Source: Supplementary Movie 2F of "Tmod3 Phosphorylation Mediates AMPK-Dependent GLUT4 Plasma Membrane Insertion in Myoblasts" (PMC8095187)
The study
The authors ask whether Tmod3, a protein that caps actin filaments, acts downstream of the energy-sensing kinase AMPK in L6 myoblasts, using knockdown, re-expressed Tmod3 variants and imaging of actin and of the glucose transporter GLUT4.

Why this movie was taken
It is one of a set comparing Tmod3 variants with and without AICAR, a drug that activates AMPK. The cells have endogenous Tmod3 knocked down and stably express Tmod3-S25D (serine 25 replaced by aspartate to mimic phosphorylation). Lifeact-tdTomato, shown in grey, labels F-actin. Cells were serum starved for 2 h, and 2 mM AICAR was added at time zero. Imaging is by TIRF microscopy, which shows only about the lowest 200 nm of the cell, next to the coverslip. Single panel, labelled S25D-AICAR; 121 frames, 15 s apart, over 30 min. Scale bar 10 µm. The white square marks a representative region used for intensity measurement; it is not a cell structure.

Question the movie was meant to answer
Does the F-actin near the lower cell surface change over time after AICAR in cells with this Tmod3 variant, and if so, how and where?

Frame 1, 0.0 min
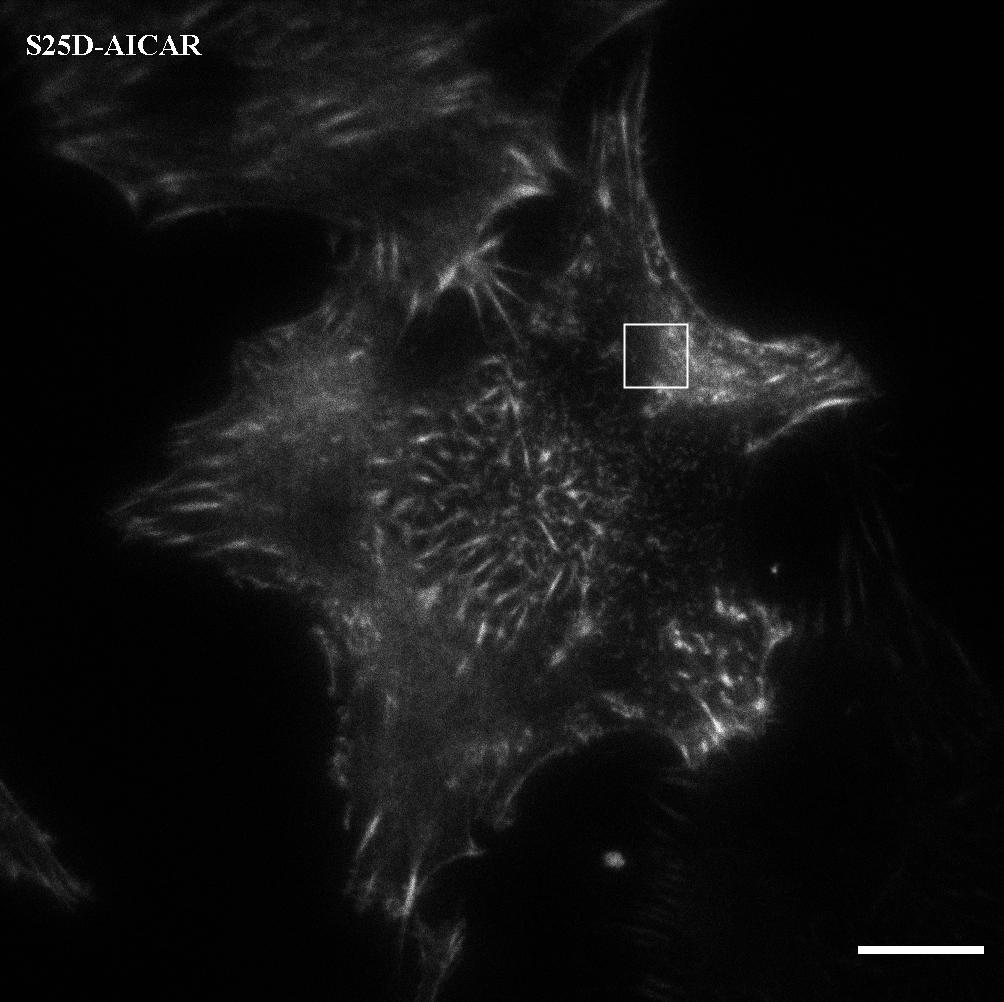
The central L6 myoblast is spread and anchored by several protrusions, and its basal cortex already holds several distinct actin networks as AICAR arrives. Actin filaments grow mainly at barbed ends and lose subunits at pointed ends. Tmod3 caps pointed ends, slowing that loss, and with tropomyosin it stabilises filaments. In muscle cells, remodelling of cortical actin helps GLUT4 vesicles reach and fuse with the plasma membrane. AICAR is converted inside cells to ZMP, an AMP mimic that activates AMPK. Because S25D carries a fixed negative charge at residue 25, the experiment asks whether basal F-actin still responds, or whether the mimic has already set the cortex in an AMPK-like state.

At this baseline, Lifeact shows short, separate bundles arranged roughly radially beneath the cell centre, unlike long stress fibres crossing the cell. Parallel bundles run into the pointed protrusions, probably ending at adhesions, and concave edges between them suggest contractile tension. A finer, dense meshwork fills the right-hand protrusion, and bright patches cluster at the lower right margin. The measurement square straddles this meshwork and a dim zone, which could have little F-actin or simply be membrane lifted beyond TIRF reach. One frame cannot show turnover.

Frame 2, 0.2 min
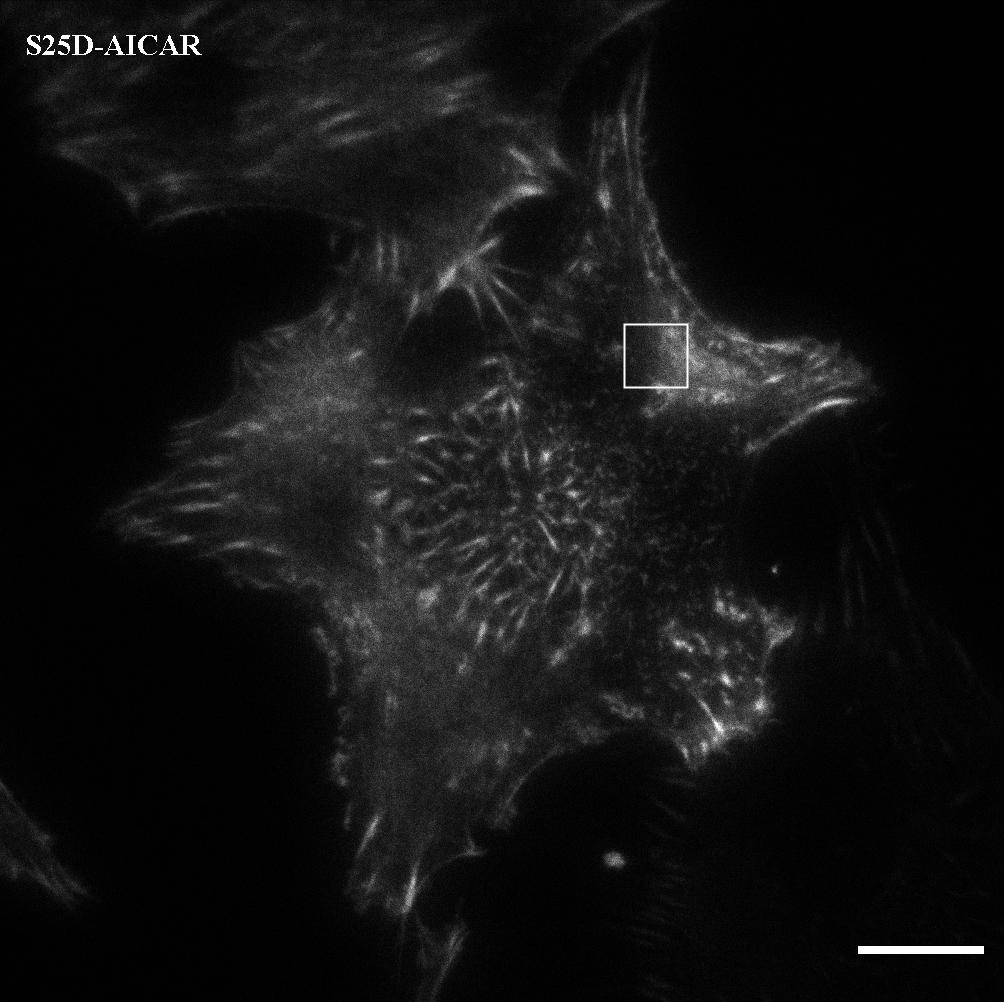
The basal actin keeps its overall architecture over these 15 s, while its finest elements already turn over. Most radial bundles beneath the cell centre, and those in the pointed protrusions, stay in place and can be matched one to one, as expected if they are crosslinked and probably adhesion-anchored. Between them, the faint short filaments and speckles change pattern, and the right-hand protrusion's meshwork rearranges slightly, with small ring-like outlines now clearer beside its upper edge. These could be actin around membrane pits or vesicles, but one frame cannot establish that, and the dimmest speckles are close to noise.

This is probably background turnover rather than a drug response: AICAR must first enter through nucleoside transporters and be phosphorylated to ZMP, and AMPK activation in muscle cells generally takes minutes. The measurement square still straddles the same boundary between meshwork and dim zone, with no clear gain or loss of F-actin, so this interval serves as near-baseline.

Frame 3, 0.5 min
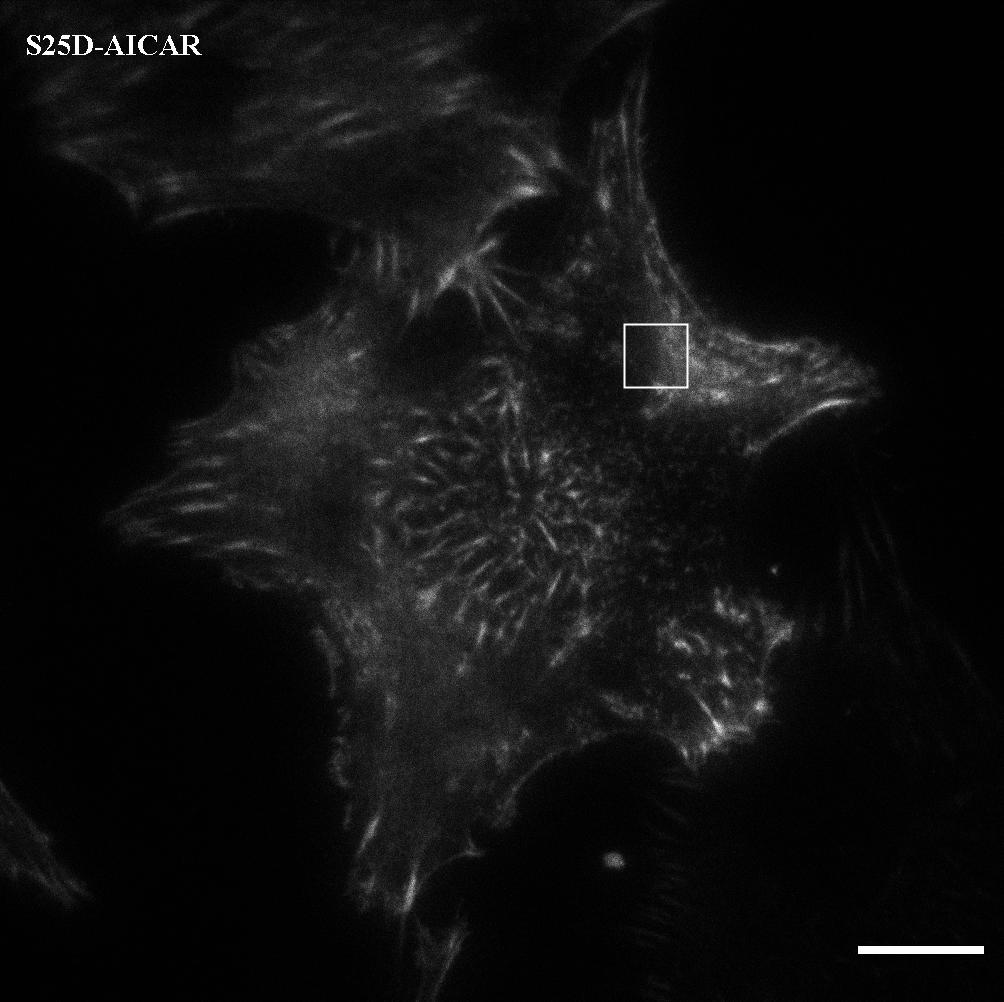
The basal cortex keeps its load-bearing actin in place while its fine meshwork goes on turning over, with still no sign of an AICAR response. The central radial bundles, the parallel bundles in the protrusions and the patches at the lower right margin can nearly all be matched to their earlier positions, so their filaments are either long-lived or replaced in place by balanced assembly and loss.

The right-hand protrusion changes more: most of the small ring-like outlines near its upper edge are less distinct, and short streaks stand out there. Such a brief lifetime would fit transient actin around pits or vesicles, but a chance rearrangement of meshwork filaments fits equally well, and the dimmer image makes thin outlines harder to follow.

Lifeact drops by about 14 to 20% in every region of this cell, in the neighbour and even in a bright spot lying off the cell, with no loss of sharpness. A brief dip in excitation is therefore likelier than bleaching, defocus or filament loss. The measurement square shows the same meshwork boundary and dims with the rest.

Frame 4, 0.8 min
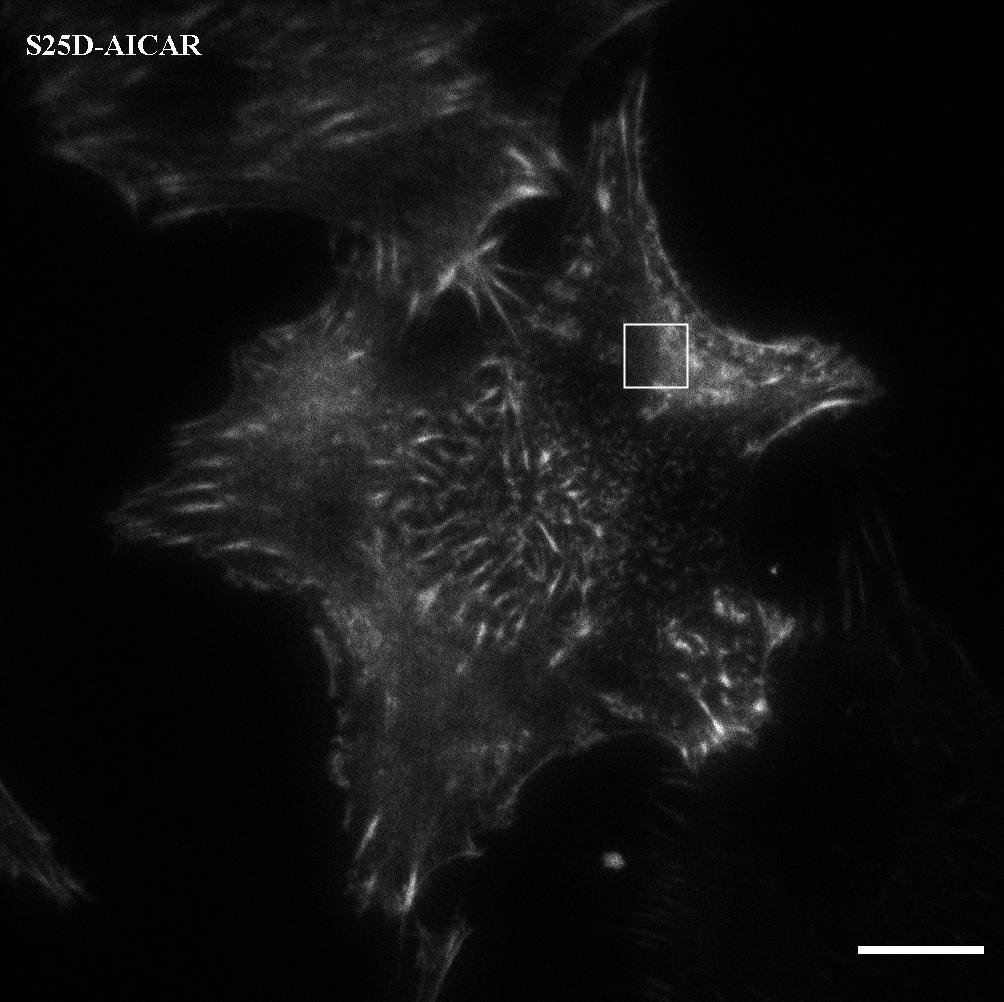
The basal cortex still keeps its bundles in place, and its sparse part also holds a thin network that outlasts single frames. In the dim region between the radial bundles and the right-hand edge, fine, short and curved Lifeact-labelled filaments are visible as they were at the start, and many can be matched to the previous time point. This part of the membrane therefore lies at least partly within TIRF reach and carries a sparse cortical network.

Those filaments did not assemble in the last 15 s: the bundles, the neighbour and the sparse zone all return to nearly the same brightness as at 0.2 min, without becoming sharper, so the momentary dimming has simply reversed. The right-hand protrusion's meshwork is rearranged in texture, consistent with continued turnover. The measurement square is within a few percent of its level at 0.2 min, with its inner side still dim, so there is no local AICAR response to report.

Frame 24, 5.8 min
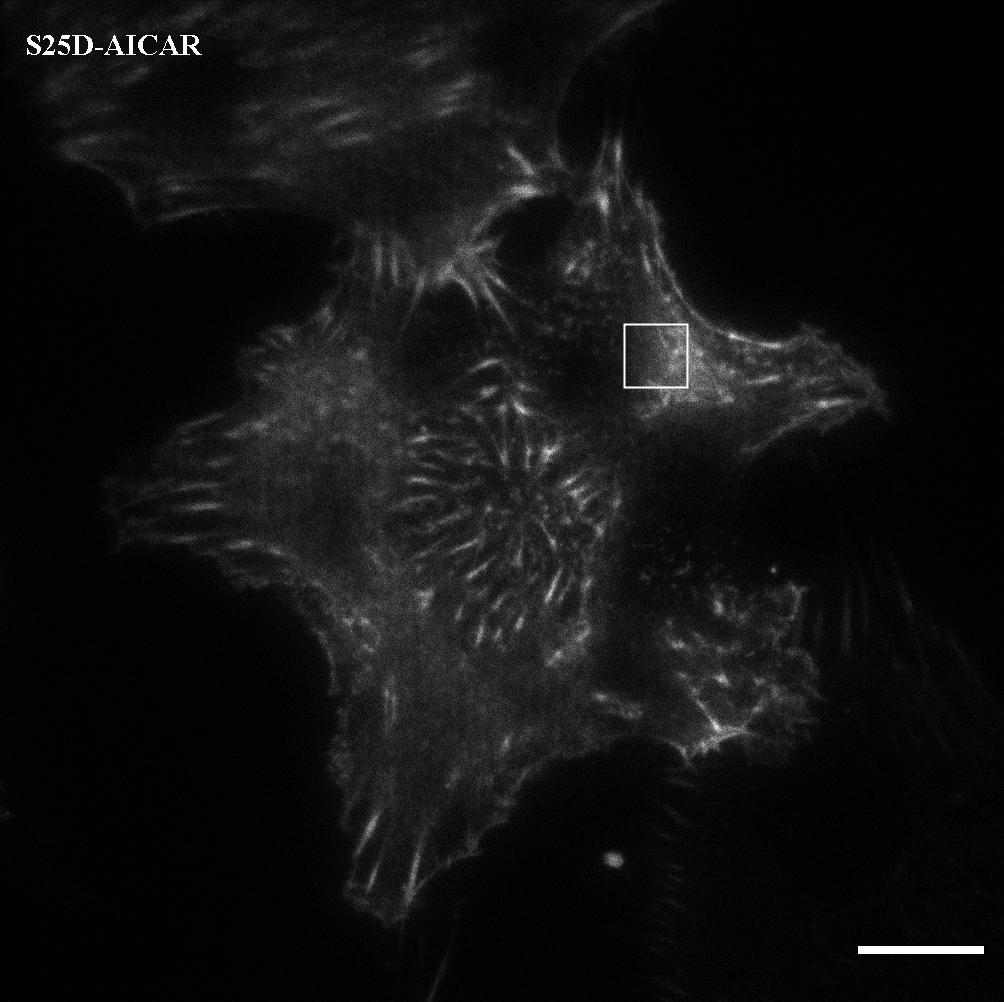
The cell has now remodelled its basal actin in different directions in different places, which fits ordinary motility better than a uniform AICAR response. At the lower right, the lobe has pushed a thin, lacy lamella about 4 µm outward on its right side, probably by branched polymerisation, while its compact F-actin patches and bright lower rim remain behind this new front. Meanwhile the upper protrusion has withdrawn by roughly 7 µm, pulling back toward a bright bundle that stays in place, and straighter bundles now run through the outer half of the right-hand protrusion, suggesting filaments aligned under myosin tension.

Beneath the cell centre, the bundles form a clearer radial rosette, with fewer fine filaments between them. The thin network to its right has largely vanished from TIRF reach, losing nearly 30% of its signal. The rosette stays sharp and the neighbour dims by only about 6%, so defocus or bleaching alone cannot explain this; local disassembly or membrane lifting could.

The measurement square holds its meshwork at about its starting brightness while the rest of the cell dims by some 10%, so it shows neither clear gain nor loss. AMPK could be active by now, but this movie alone cannot link these changes to AICAR.

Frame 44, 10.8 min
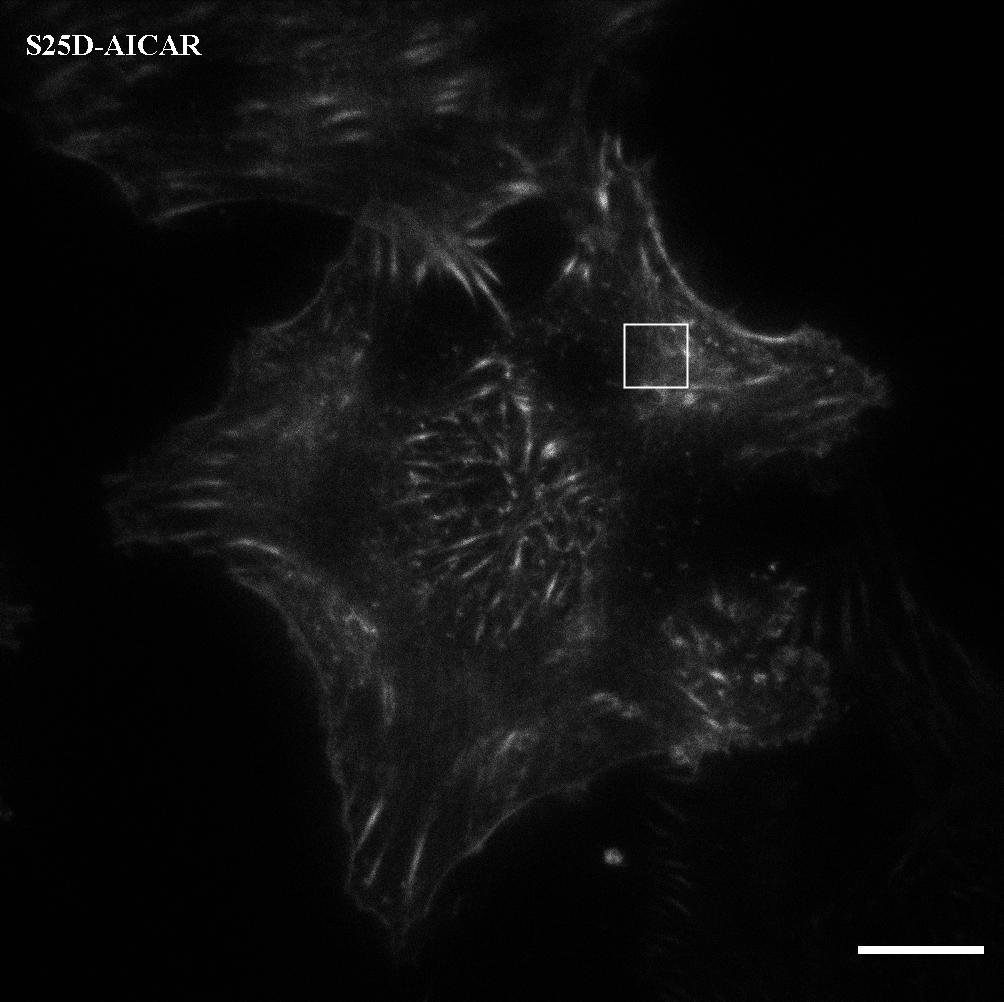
The cell has calmed much of its left side while its basal networks keep turning over. The fringed margins above and below the left protrusion have become smooth, concave edges, and the edge running from the lower protrusion to the lower-right lobe is smooth too. Protrusive assembly has probably quietened there, leaving myosin tension to draw the edge taut between adhesions. The bundles in the left and lower protrusions persist, so those anchor sites appear to have held.

Elsewhere the cortex reorganises. The lower right of the rosette loses its clear radial order to short, curved, interlinked filaments, while bundles on the left and top stay radial. The lower-right lobe keeps a rounded advancing front as its bright lower rim fades, and the right-hand protrusion's lower margin broadens.

Lifeact falls by about a quarter in the neighbour and in a bright spot off the cell, so much of the dimming here comes from imaging. The meshwork in the measurement square falls further, by about a third of its starting level, so some local F-actin is probably lost or lifted out of reach; there is certainly no gain after AICAR. That would fit S25D having preset the cortex, though only the comparison movies can test this.

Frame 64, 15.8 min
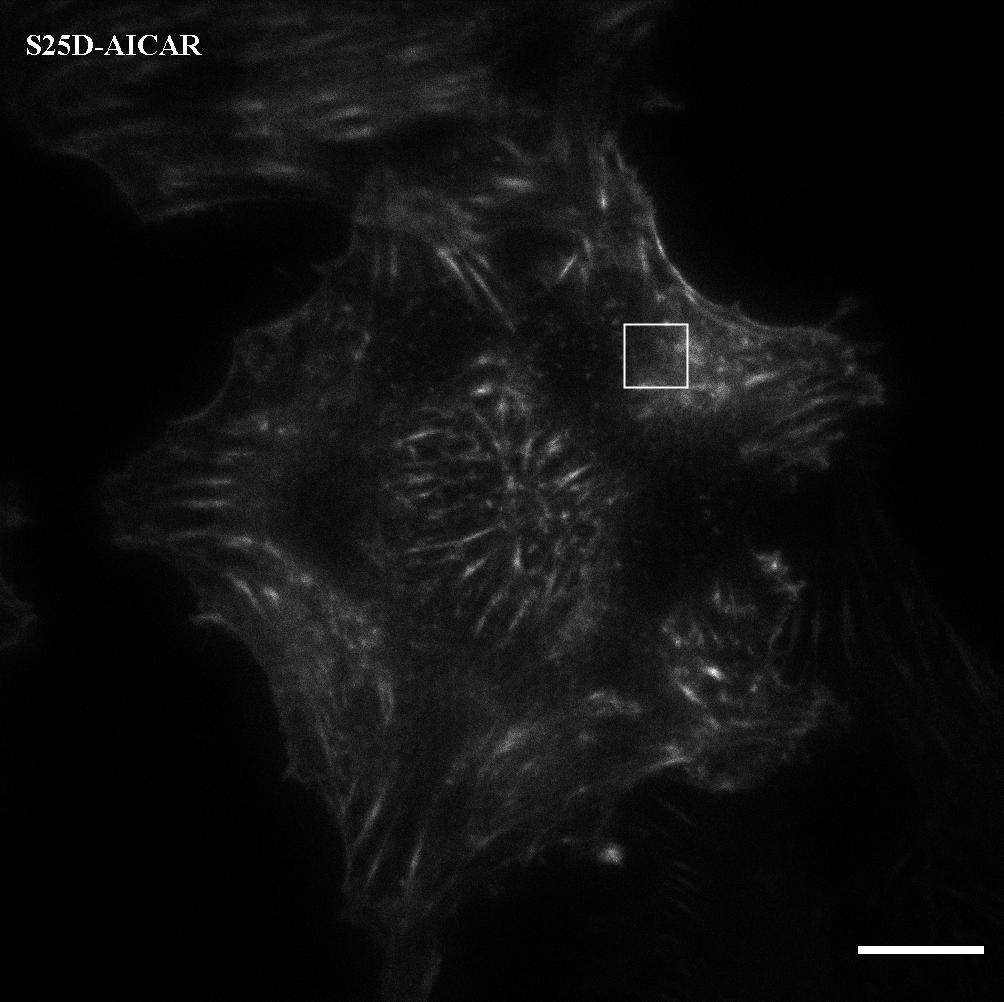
The cell has resumed spreading along its lower side, so the quiet I described there was only temporary. From about 12.5 to 15 min the concave edge between the left and lower protrusions moves outward by about 2 µm into a thin lamella with an irregular margin, and short new bundles lie within it. The edge between the lower protrusion and the lobe advances farther, about 6 µm, until it reaches a stationary bright spot that had lain outside the cell since the start; the edge beside the lobe has likewise reached a smaller one. Renewed polymerisation probably drives these advances, with some filaments then aligning under tension. The edge above the left protrusion draws slightly inward.

The lower-right lobe loses its rounded outer front, leaving curled outlines, but spreads more than 3 µm at its lower edge. In the rosette, straight bundles lengthen on the upper right, while curved filaments persist lower down. The upper neighbour spreads bundled lamella over the gap beside the upper protrusion.

The meshwork in the measurement square dips to about half its starting signal near 13 min, then recovers only in part, so its level resembles that at 10.8 min. Gains and losses remain local, arguing against a uniform basal F-actin response to AICAR.

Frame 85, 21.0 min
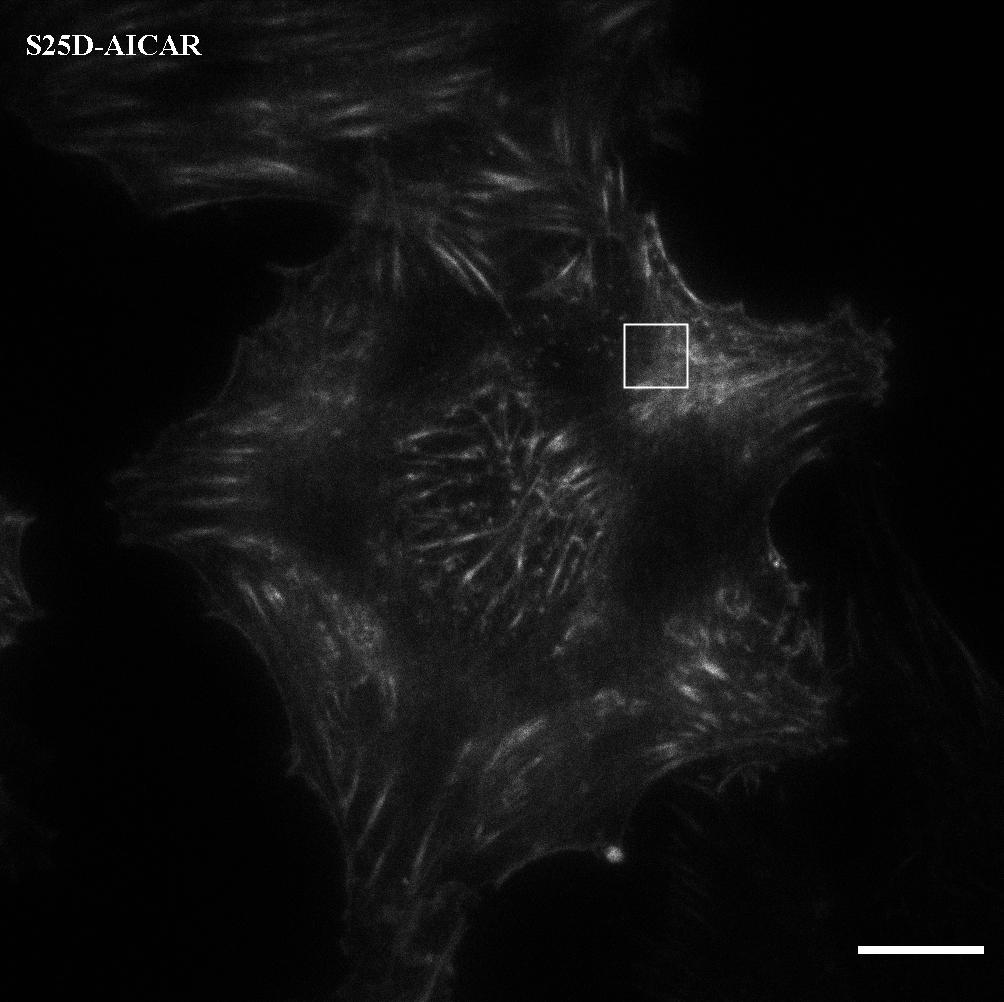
The cell now holds its lower and right margins taut between fixed points, with little net change in its spread area. The right-hand protrusion's lower margin has lost its fringe, and a smooth concave edge spans the gap to the lower-right lobe, ending near the small bright spot the cell had reached. Similar arcs meet at the larger bright spot on the lower edge. Because that spot lay outside the cell before the edge arrived, it is probably debris or an old remnant on the substrate to which the edge now adheres, not an adhesion the cell built there. Within the right-hand protrusion, meshwork has given way to more bundles aligned along its axis, as expected under myosin tension, while its tip stays ruffled. The lower-right lobe is withdrawing its rounded lower front, leaving fine fibres outside a straighter edge.

In the rosette, many short curved filaments are replaced by longer, linked bundles, including one running obliquely across its centre. End-to-end joining, growth or sliding could each produce this.

Lifeact rises by about a quarter in the right-hand protrusion while the neighbour brightens only about 5%, so F-actin probably builds up there. The measurement square's meshwork recovers by nearly a fifth but stays below its starting level. F-actin is being redistributed locally, without the basal cortex clearly gaining or losing it uniformly.

